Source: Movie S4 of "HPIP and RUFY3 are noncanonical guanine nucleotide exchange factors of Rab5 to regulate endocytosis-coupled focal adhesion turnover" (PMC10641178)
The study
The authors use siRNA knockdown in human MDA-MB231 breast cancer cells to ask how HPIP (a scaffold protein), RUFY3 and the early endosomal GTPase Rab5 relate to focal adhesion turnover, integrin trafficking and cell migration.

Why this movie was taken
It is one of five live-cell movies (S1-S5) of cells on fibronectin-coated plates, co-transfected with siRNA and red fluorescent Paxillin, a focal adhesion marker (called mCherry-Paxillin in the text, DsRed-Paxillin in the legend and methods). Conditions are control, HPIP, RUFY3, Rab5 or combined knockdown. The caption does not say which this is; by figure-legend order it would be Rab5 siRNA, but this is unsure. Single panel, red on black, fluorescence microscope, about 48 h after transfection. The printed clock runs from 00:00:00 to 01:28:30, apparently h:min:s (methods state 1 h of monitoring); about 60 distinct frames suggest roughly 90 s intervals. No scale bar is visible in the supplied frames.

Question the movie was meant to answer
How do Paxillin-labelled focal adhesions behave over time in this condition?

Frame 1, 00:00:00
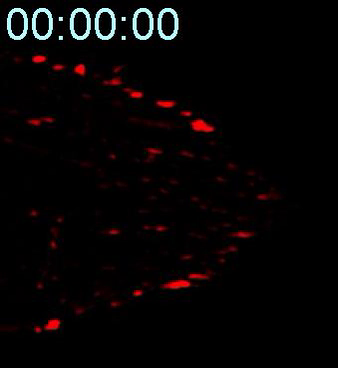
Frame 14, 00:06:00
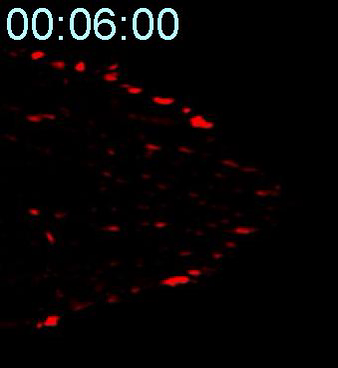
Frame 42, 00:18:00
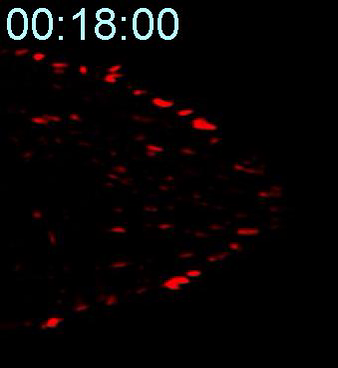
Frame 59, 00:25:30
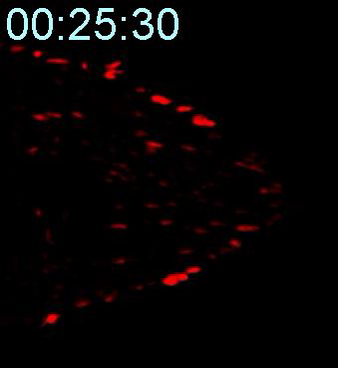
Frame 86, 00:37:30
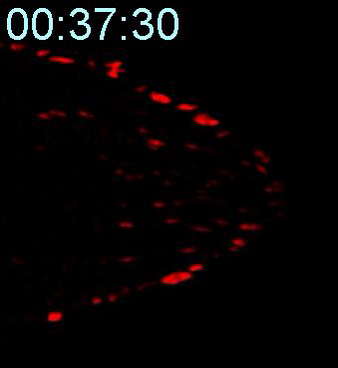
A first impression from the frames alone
Interior adhesion moves steadily tipward while the oval first-flank plaque slips rearward, although the flanks keep their spacing. Seen: against the rearmost opposite-flank anchor, this interior adhesion moves tipward through much of the movie, by roughly 5-7% of the visible cell length. Most of the movement comes in the first half hour and it is slower afterwards. The oval plaque shifts slightly rearward relative to the two largest plaques, whose separation across the cell is almost unchanged. Stage drift cannot produce opposite movements in one frame. Established: adhesions can slide or treadmill under actomyosin load, and under retracting regions they usually slide inward. Inference: the tipward motion of an interior adhesion in a cell that does not advance may reflect front-end Paxillin gain, a contractile fibre pulling toward the tip, or internal shear between the ventral actin network and the flank cables.

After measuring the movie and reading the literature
Inner cell anchors creep toward the tip
In one breast cancer cell (treated to lower Rab5), 9 of 11 tracked inner anchoring spots on the cell-body side crept slowly toward the cell's pointed end over an hour and a half, relative to large edge anchors that kept their spacing.

What could not be tested comes first. There is no mark on the dish, no actin or force channel, no bleaching, and one cell per condition. So motion here is relative to the cell's own edge anchors, and cause is inference.

Focal adhesions that move usually slide inward, toward the cell centre. The first reader noticed one small interior adhesion in this pointed cell going the other way, toward the tip, while an oval plaque on the opposite flank slipped back.

The relative motion is real. The adhesion is one object through all 60 distinct images. It advances 17-20 px against each of three flank anchors, 6-7% of the visible length, while the two largest plaques stay 158-160 px apart. Shift, similarity and affine registration barely change this. The oval goes back 5-9 px, but edge adhesions scatter by about 5 px, so its slip is real in direction and not exceptional in size.

Other corrections: the pace is fairly steady, not concentrated in the first half hour. The adhesion is not alone: 9 of 11 interior adhesions on the cell-body side creep tipward, two do not, and five nearer the tip stay put on average. Both of its ends move, its length settles and it brightens, so front growth alone is rejected. Sliding and balanced treadmilling are not distinguished.

My best reading is that weakly held interior adhesions are drawn along their fibre axis toward the tip while large flank plaques hold. Against it, some tip-side adhesions also move tipward. The main rival is an interior fixed to the dish with flanks slipping back: over the whole film the raw shifts are +6 px for the interior adhesion and -11 to -14 for the anchors. In the first 42 minutes, however, the anchors hardly move while the adhesion gains 13 px, unless stage drift happened to cancel.

A similar movement is clear in 1 of 4 other movies: in S2 an elongated adhesion passes 29 px along a neighbouring plaque, though it dims. It was not seen in control S1 or in S5, and S3 was mixed. Nothing follows about Rab5.

Fig. 6A identifies S4 as siRab5. The paper measures fluorescence loss and does not report position in the passages read; the Fig. S3 image could not be seen. Published sliding is centripetal and faster: 0.21-0.42 um/min for integrin flow, or ending in disassembly in about ten minutes. Here it is about 14 nm/min by an approximate scale. This is a slow, tipward case of known adhesion movement: real, unreported and modest.

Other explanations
1. Interior fixed to the dish, flank array slipping backward as the tip slowly retracts. For: no substrate mark and an empty background, so absolute motion is unknown; over the whole film the interior adhesion moves only +6 px in raw pixels while the anchors move -11 to -14; in the second half all go back, the interior one least. Against: over the first 42 min the three anchors change by only -1.5 to +3.5 px while the interior adhesion moves +13, and two interior adhesions stay with the flanks. A common shift of all objects in y shows that stage drift is present, so drift could have cancelled a flank shift. ~0.3.
2. Front-end Paxillin gain only. Against: the rear end advances 15 px and length settles. ~0.05.
3. Drift, rotation, zoom or track switching. Against: survives shift, similarity and affine registration; one continuous object. ~0.03.
4. Flattening, tilt or focus change. Against: affine fit does not remove it; brightness rises. ~0.06.
5. A specific effect of Rab5 loss. Not testable: one cell, and S2 shows a like movement under another siRNA. ~0.05.

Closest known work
Nearest: PMC8007706 (opened in passages), inward sliding of focal adhesions; beta3 integrin flow 0.21 um/min wild-type, 0.42 mutant. Same: adhesions translocate. Differs: inward, more than ten times faster, integrin flow measured. 
PMC11217342 (opened in passages): contraction-driven centripetal sliding of peripheral adhesions ending in disappearance within about 10 min. Differs: here interior, slow, tipward, and brightening.
PMC4714978 (opened in passages): ventral stress fibres apply tension to adhesions at their ends; no opposed adhesion shifts in the passages read.
PMC3136503 (opened in passages): automatic tracking of Paxillin adhesions; no tipward interior drift in the passages read.
PMC3718327 (opened in passages): stress-fibre review.
PMC8610420 (abstract only): treadmilling stress fibres with internal adhesions; front-forming adhesions stay stationary.
What is left as new: only the direction (tipward, relative to fixed flanks), the slow rate and the persistence, in one cell plus one adhesion in a second. Search reached open titles and abstracts only.

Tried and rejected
Frame-to-frame correlation alone for drift (upset by the frame-100 jump, though it returns). Seven hand-seeded tracks, then automatic blob linking of the whole field. Registration by shift, similarity and affine fits. Six different single or joint references. Half-maximum end tracking; dim adhesions gave unreliable ends (int111 late, int143 early, int161 late). Automatic maps of the other movies accumulate correlation error and were unreliable for dim adhesions, so hand-seeded tracks were used in S1, S2 and S5 (none in S3); several (S2 e123, S5 tipR, S1 int2 late) switched or faded and were ignored. A last literature search was refused because the limit was reached.

